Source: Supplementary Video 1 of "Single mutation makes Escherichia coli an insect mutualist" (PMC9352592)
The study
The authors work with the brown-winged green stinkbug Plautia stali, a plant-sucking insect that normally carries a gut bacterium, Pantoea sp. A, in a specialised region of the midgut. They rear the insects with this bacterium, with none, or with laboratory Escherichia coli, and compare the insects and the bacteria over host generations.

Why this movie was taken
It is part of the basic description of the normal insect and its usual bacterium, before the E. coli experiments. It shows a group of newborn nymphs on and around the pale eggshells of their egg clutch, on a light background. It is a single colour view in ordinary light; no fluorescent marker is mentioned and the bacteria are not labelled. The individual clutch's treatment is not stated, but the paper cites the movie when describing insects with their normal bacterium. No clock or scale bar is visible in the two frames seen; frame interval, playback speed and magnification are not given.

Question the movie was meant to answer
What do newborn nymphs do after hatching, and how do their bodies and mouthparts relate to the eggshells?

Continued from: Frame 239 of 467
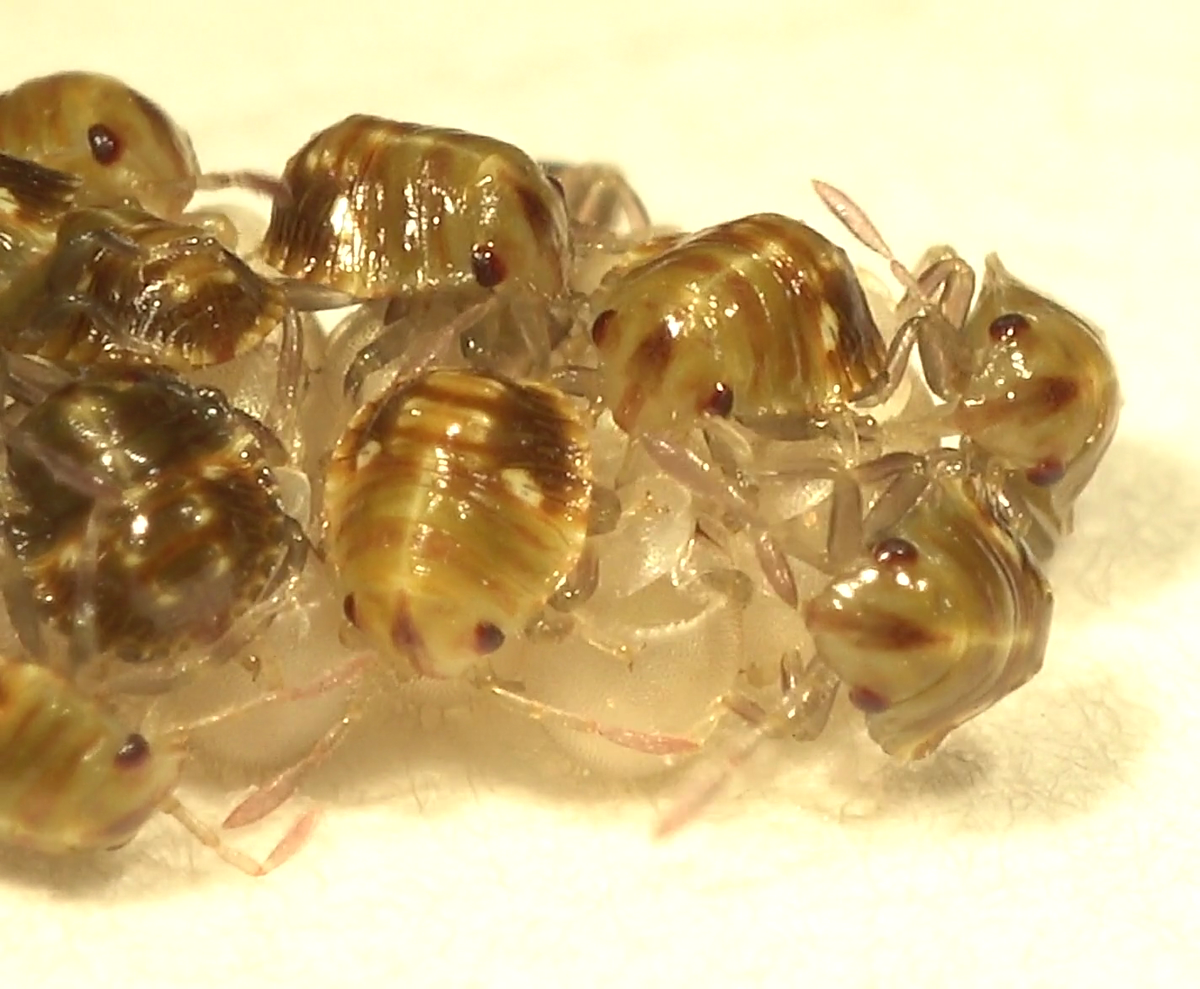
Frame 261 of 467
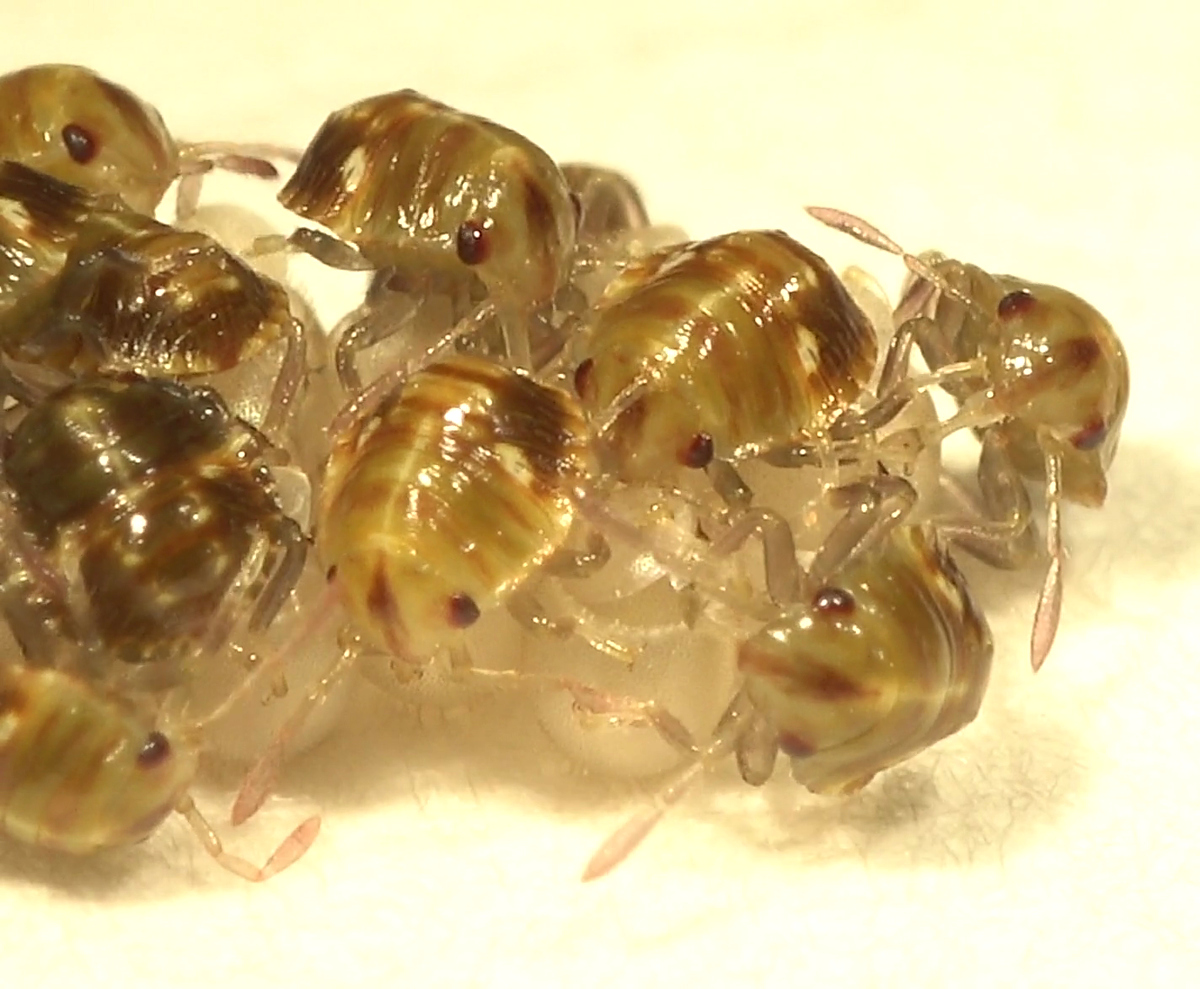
The sibling behind the central nymph now clearly directs its mouthparts down into the clutch, adding a fourth nymph to those that appear to probe. It raises its abdomen and tips its head down, and a straight, pale rod stays between the front of its head and the shells while its near antenna sweeps separately and its legs stand apart, so the rod is very probably a lowered labium. The raised hind body would help set the labium steeply against a surface; late on, a hind leg lifts free while the other legs hold. A rear neighbour's antenna reaches this nymph's flank, then withdraws, without driving it off.

The outermost nymph strengthens its own case: one antenna stays raised and the other swings down outside the group, while a pale rod still runs inward from between its eyes. The lower outer nymph creeps back toward the front shell, so its retreat was again brief, and its dark labial end rests across that shell's fringed lip. The central nymph's dark labial end pokes out over the same shell beside an antenna base. The lip and the gaps between shells therefore draw several mouthparts at once, perhaps because maternal secretion collects there, though that is a guess. Stylet entry and bacterial uptake remain unproven.

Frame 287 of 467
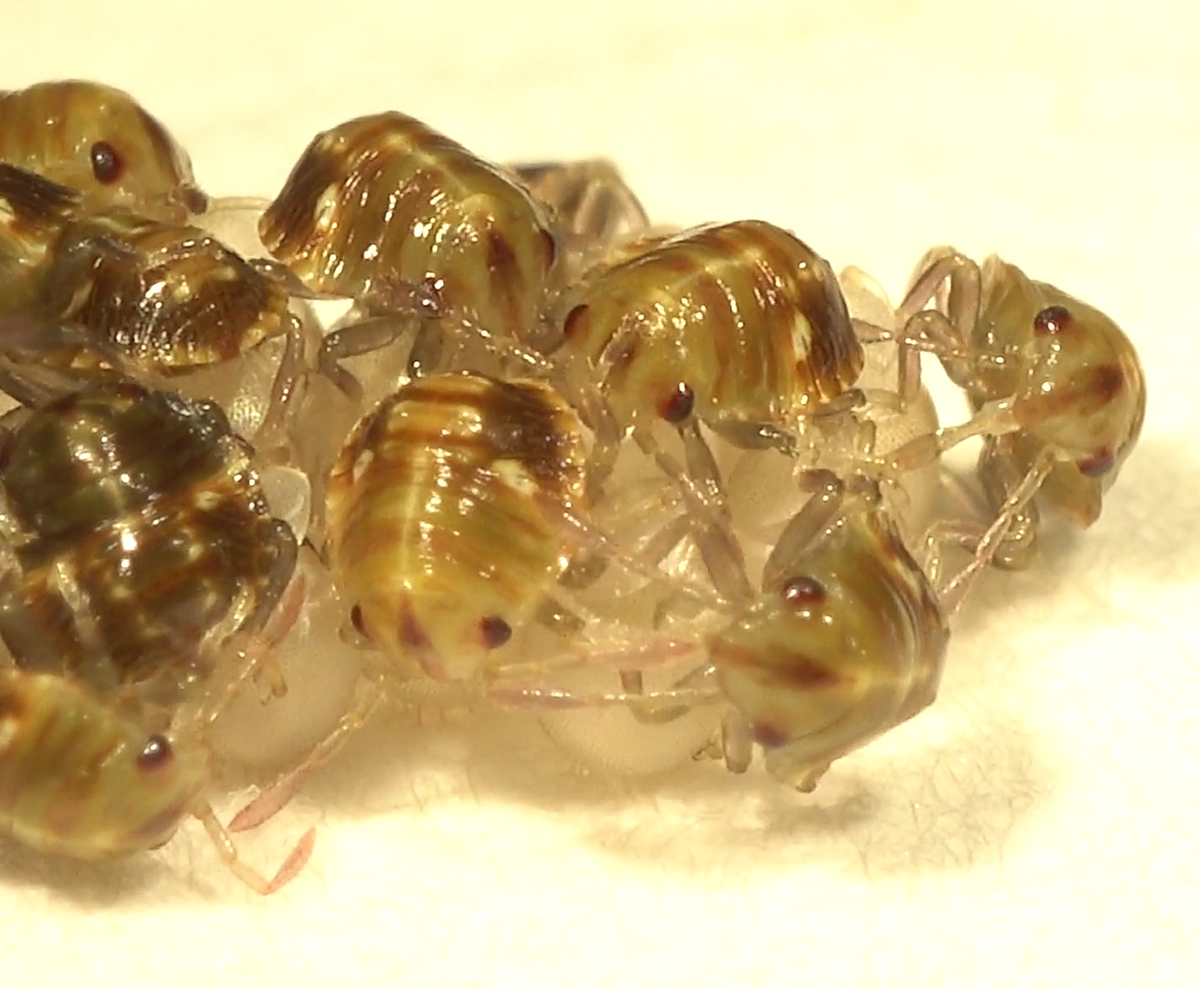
The nymphs are touching one another more while three of them keep their mouthparts on the shells. The central nymph stretches its labium out from beneath its head, dark end over the side of the front shell, then draws it in and turns until both eyes face us. By the end, one of its antennae reaches the lower outer nymph's head while that sibling's antenna reaches back beneath the central nymph's head. This mutual sampling probably exchanges touch and chemical cues that keep siblings together at the clutch.

The outermost nymph's pale midline rod stays directed among the shells as its raised antenna comes down into the group and the other swings inward toward the lower outer nymph. With both antennae accounted for, and the rod paler than the legs and visibly jointed, it is a labium; a darker segment lies against a shell wall, but the tip beyond it is obscured. The lower outer nymph's dark labial end stays at the front shell's lip, partly on the outer face just below the rim.

The labium behind the central nymph soon disappears as that nymph rolls its head down. An antenna, probably from the nymph above the opened shell, passes across its face without displacing it. Whether it is still probing cannot be judged, and bacterial uptake remains unseen.

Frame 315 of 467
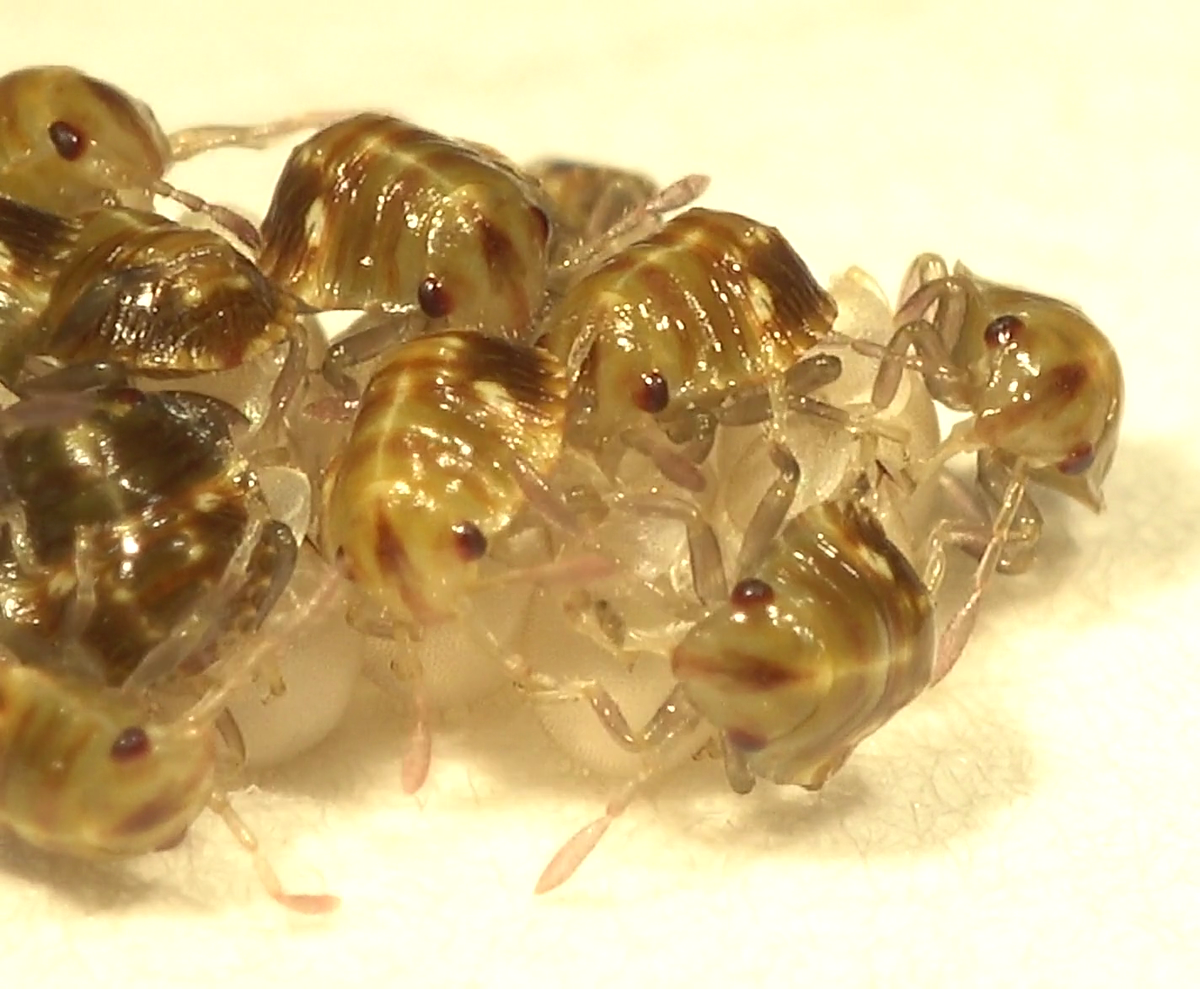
The central nymph reaches its labium across to the front shell, so the close mutual sampling gives way to renewed mouthpart exploration. A pale, jointed rod swings out from the midline of its head, shows a dark end briefly, and then settles slantwise with that end among the lower outer nymph's forefeet near the front shell's lip. Both of its antennae are accounted for: one extends toward the lower outer nymph and stops short, while the other hangs over a shell with its swollen tip plain. The third rod is therefore its labium, though feet hide the point of contact.

The lower outer nymph draws one antenna from beneath the central nymph's head down to the substrate; it swings the other from the central nymph's flank up in front of the nymph above the opened shell, then back. Neither sibling flees, so brief touch appears tolerated and probably exchanges contact and chemical cues.

The outermost nymph's labium still points into the clutch, its darker segment against a shell until the head moves in and foreshortens it, while an antenna swings outward and partly back beside it. Held mouthparts with independent antennal searching still fit probing, but the hidden tip leaves *Pantoea* uptake unproven. The labium of the sibling behind the central nymph has not reappeared, and no nymph disperses.

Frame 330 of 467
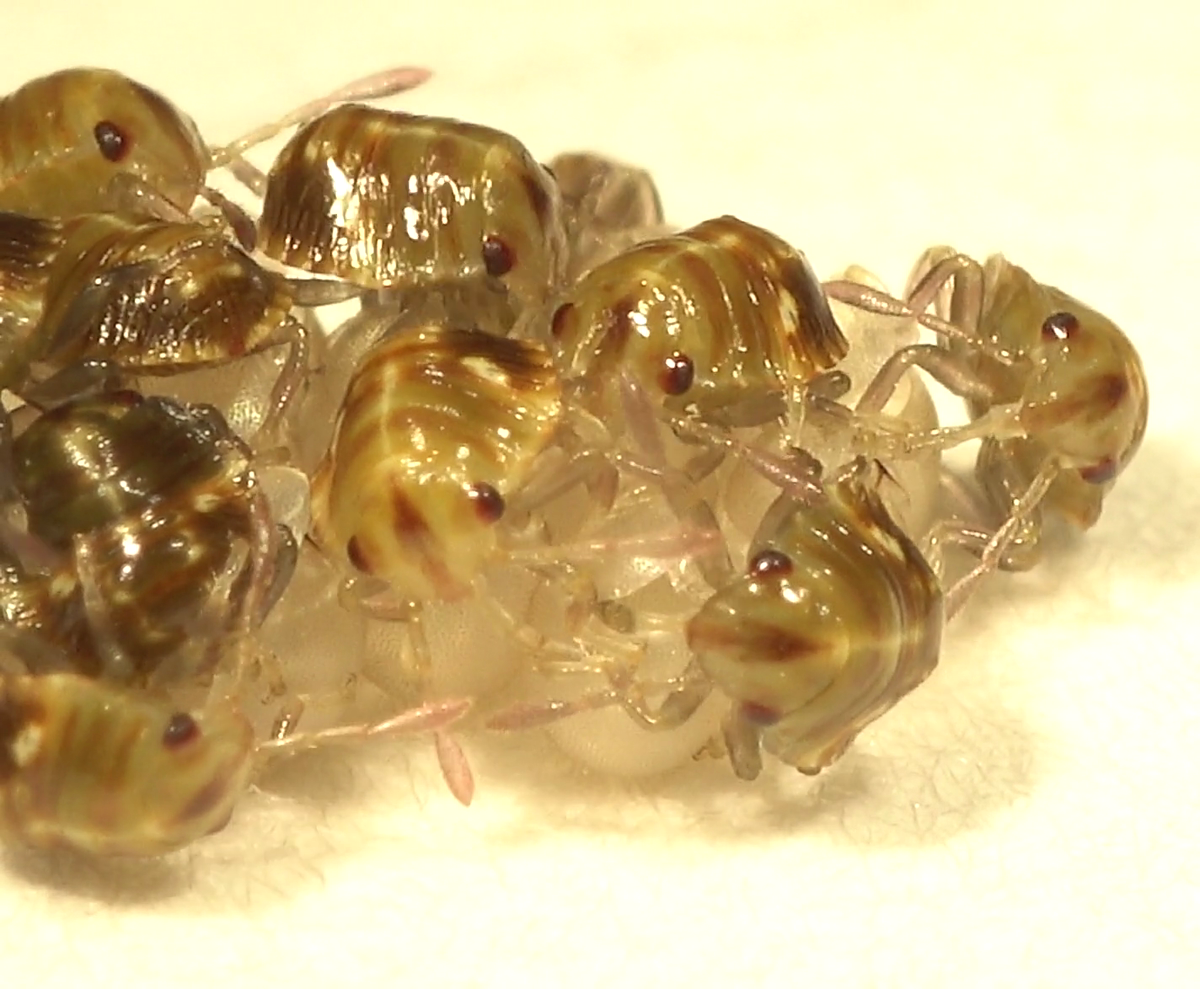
Two nymphs now hold extended labia in plain view, and this is among the clearest evidence so far. The outermost nymph's head edges outward, yet the pale midline rod still spans the gap to the shells. One antenna extends inward to the hind body of the nymph above the opened shell, while the other hangs toward the lower outer nymph, so with both accounted for the rod is its labium, its tip still blending into the shell edges. The central nymph keeps its own jointed labium slanted across to the front shell, apart from its hanging and outstretched antennae; its end stays hidden among the lower outer nymph's forefeet. A hold this steady fits probing or surface feeding at the shell's lip, but neither stylets nor fluid can be seen.

Antennal searching converges on the front shell. The lower outer nymph first lifts its antenna off the substrate; later the front nymph swings one up until it crosses the central nymph's hanging antenna. The nymph above the opened shell turns both eyes toward us and reaches an antenna toward the lower outer nymph's back. None retreats, consistent with tolerated contact.

Behind the central nymph, the sibling abruptly tilts at the end and uncovers legs beneath it, probably regaining footing or resetting its mouthparts. No labium stands clear there, and *Pantoea* uptake remains unseen.

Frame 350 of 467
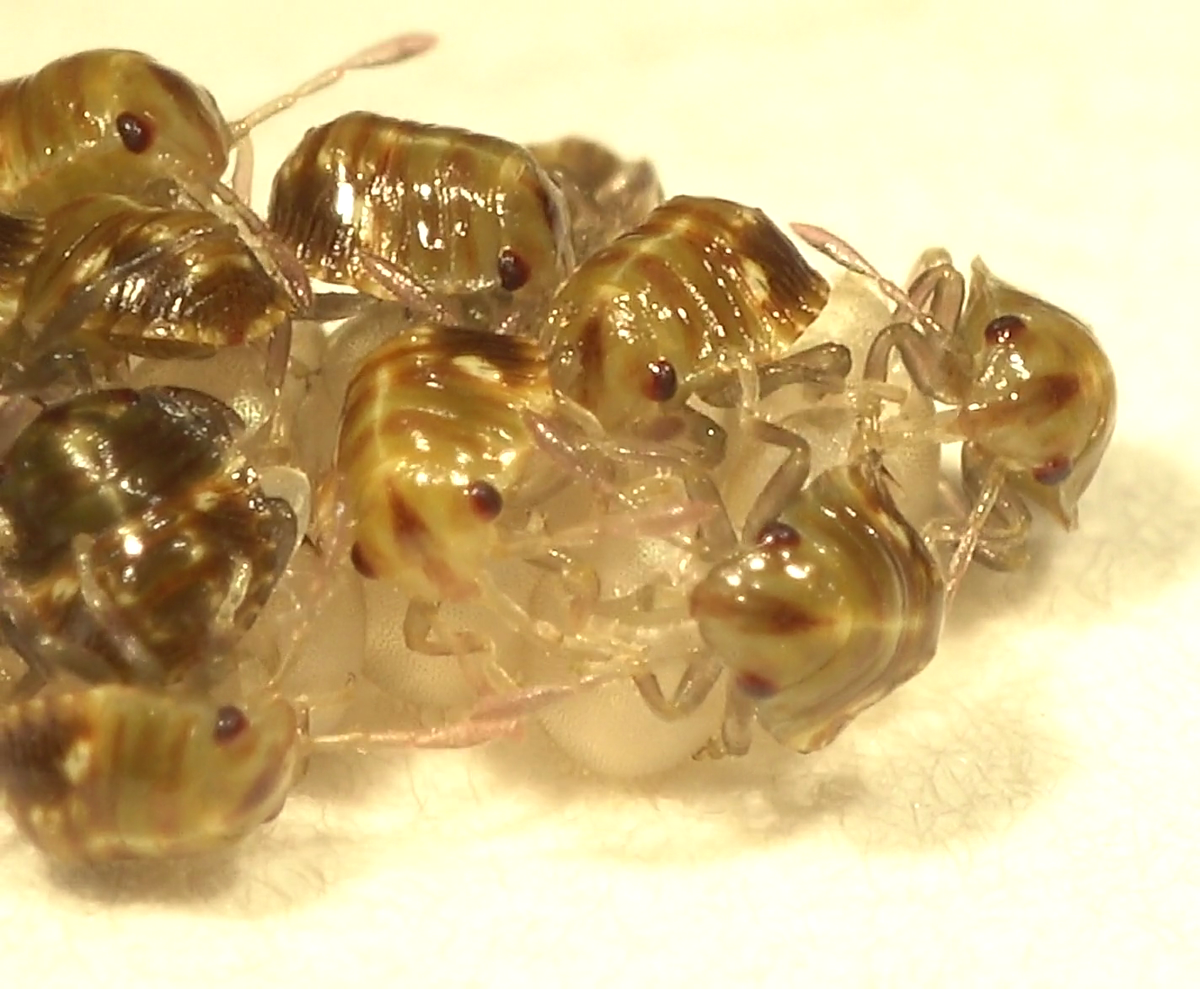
The nymphs keep testing one another while the outermost and central ones go on holding their labia to the clutch. The outermost nymph edges back inward and its pale midline rod foreshortens, yet the rod still runs from between its eyes to the shells. One antenna stays over the hind body of the nymph above the opened shell and the other hangs outside, so the shorter view fits its body moving over a held labium. The tip is still buried. The central nymph's labium remains slanted across to the front shell's lip, its end hidden by the lower outer nymph's forefeet.

Contact passes between several siblings. The central nymph's antenna sweeps to the lower outer nymph's head, or in front of it, then draws back. The front nymph dips an antenna to the substrate, then edges forward and returns it across the front shell toward the lower outer nymph's antenna. Such touching goes on beside extended mouthparts and does not visibly interrupt them.

Behind the central nymph, the tilted sibling settles low again as a rear neighbour's antenna travels over its hind body. Another antenna passes beneath it, possibly its own, but no labium stands clear, so its tilt may have been only refooting. None retreats from touch, and *Pantoea* uptake remains unseen.

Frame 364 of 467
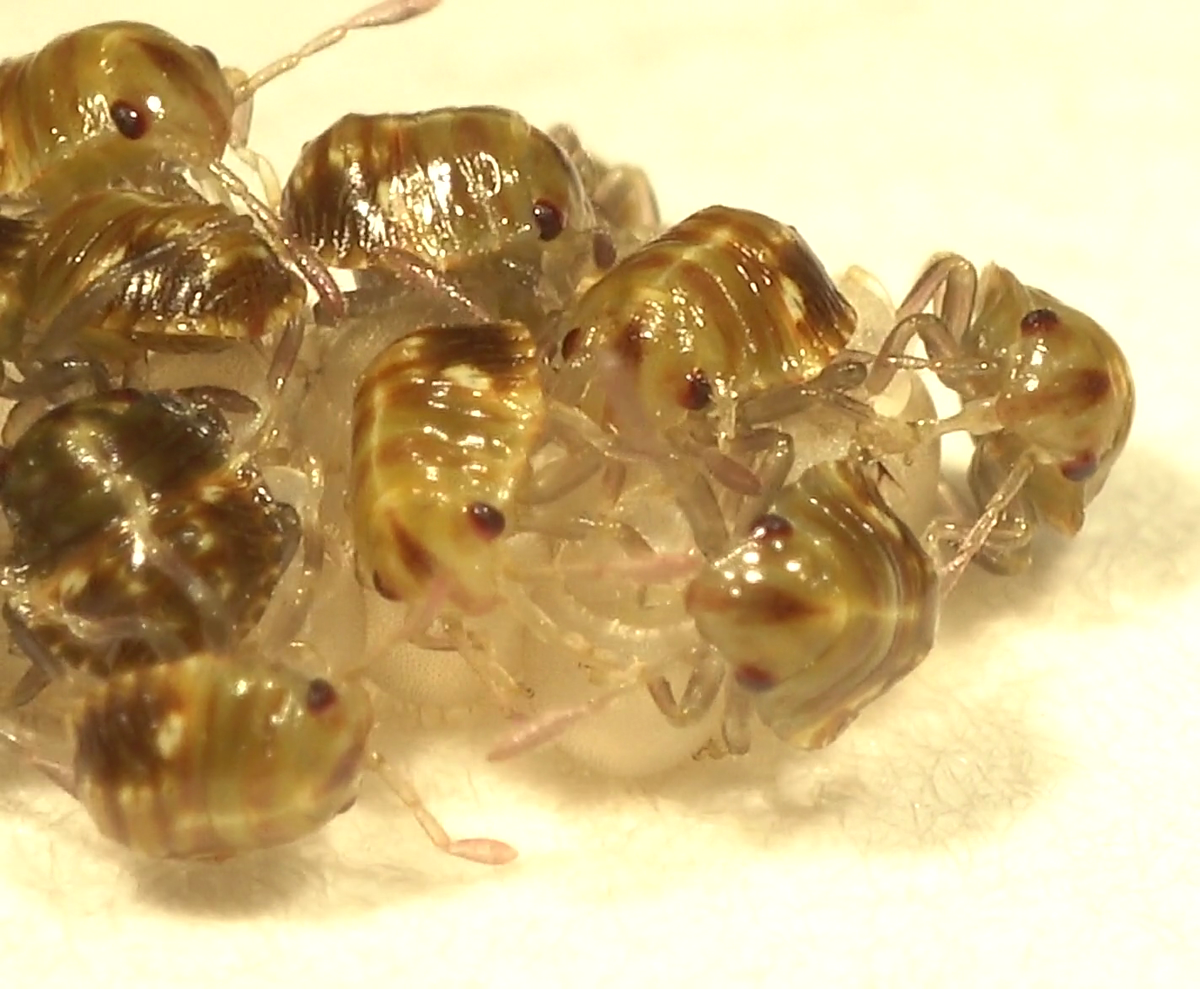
The front nymph is walking along the clutch edge while sampling with both antennae, so movement here is local searching rather than dispersal. One antenna dips from the front shell, lifts again, then swings down to the substrate as the nymph steps forward; the other rises between its siblings, and an antennal tip reaches the central nymph's face by the end, probably this second one. Such alternation probably lets it compare surfaces while keeping contact with the group.

The central nymph does not withdraw its mouthparts under this attention. Its labium still slants across to the lip of the front shell while the lower outer nymph's antenna lies over it for part of the interval. Inside the opening of that shell, a small dark piece below the lower outer nymph's head is probably that nymph's labial end.

The outermost nymph draws its head slightly outward, yet its pale midline rod still spans the gap to the shells. Its raised antenna comes down, apparently inward beside the rod, while the other hangs outside, again supporting a held labium and probable probing. The tips remain hidden, so *Pantoea* uptake is unproven.

Behind the central nymph, the sibling rises on its legs and turns until apparently both eyes show. With no labium clear beneath it, this looks more like refooting than renewed probing.

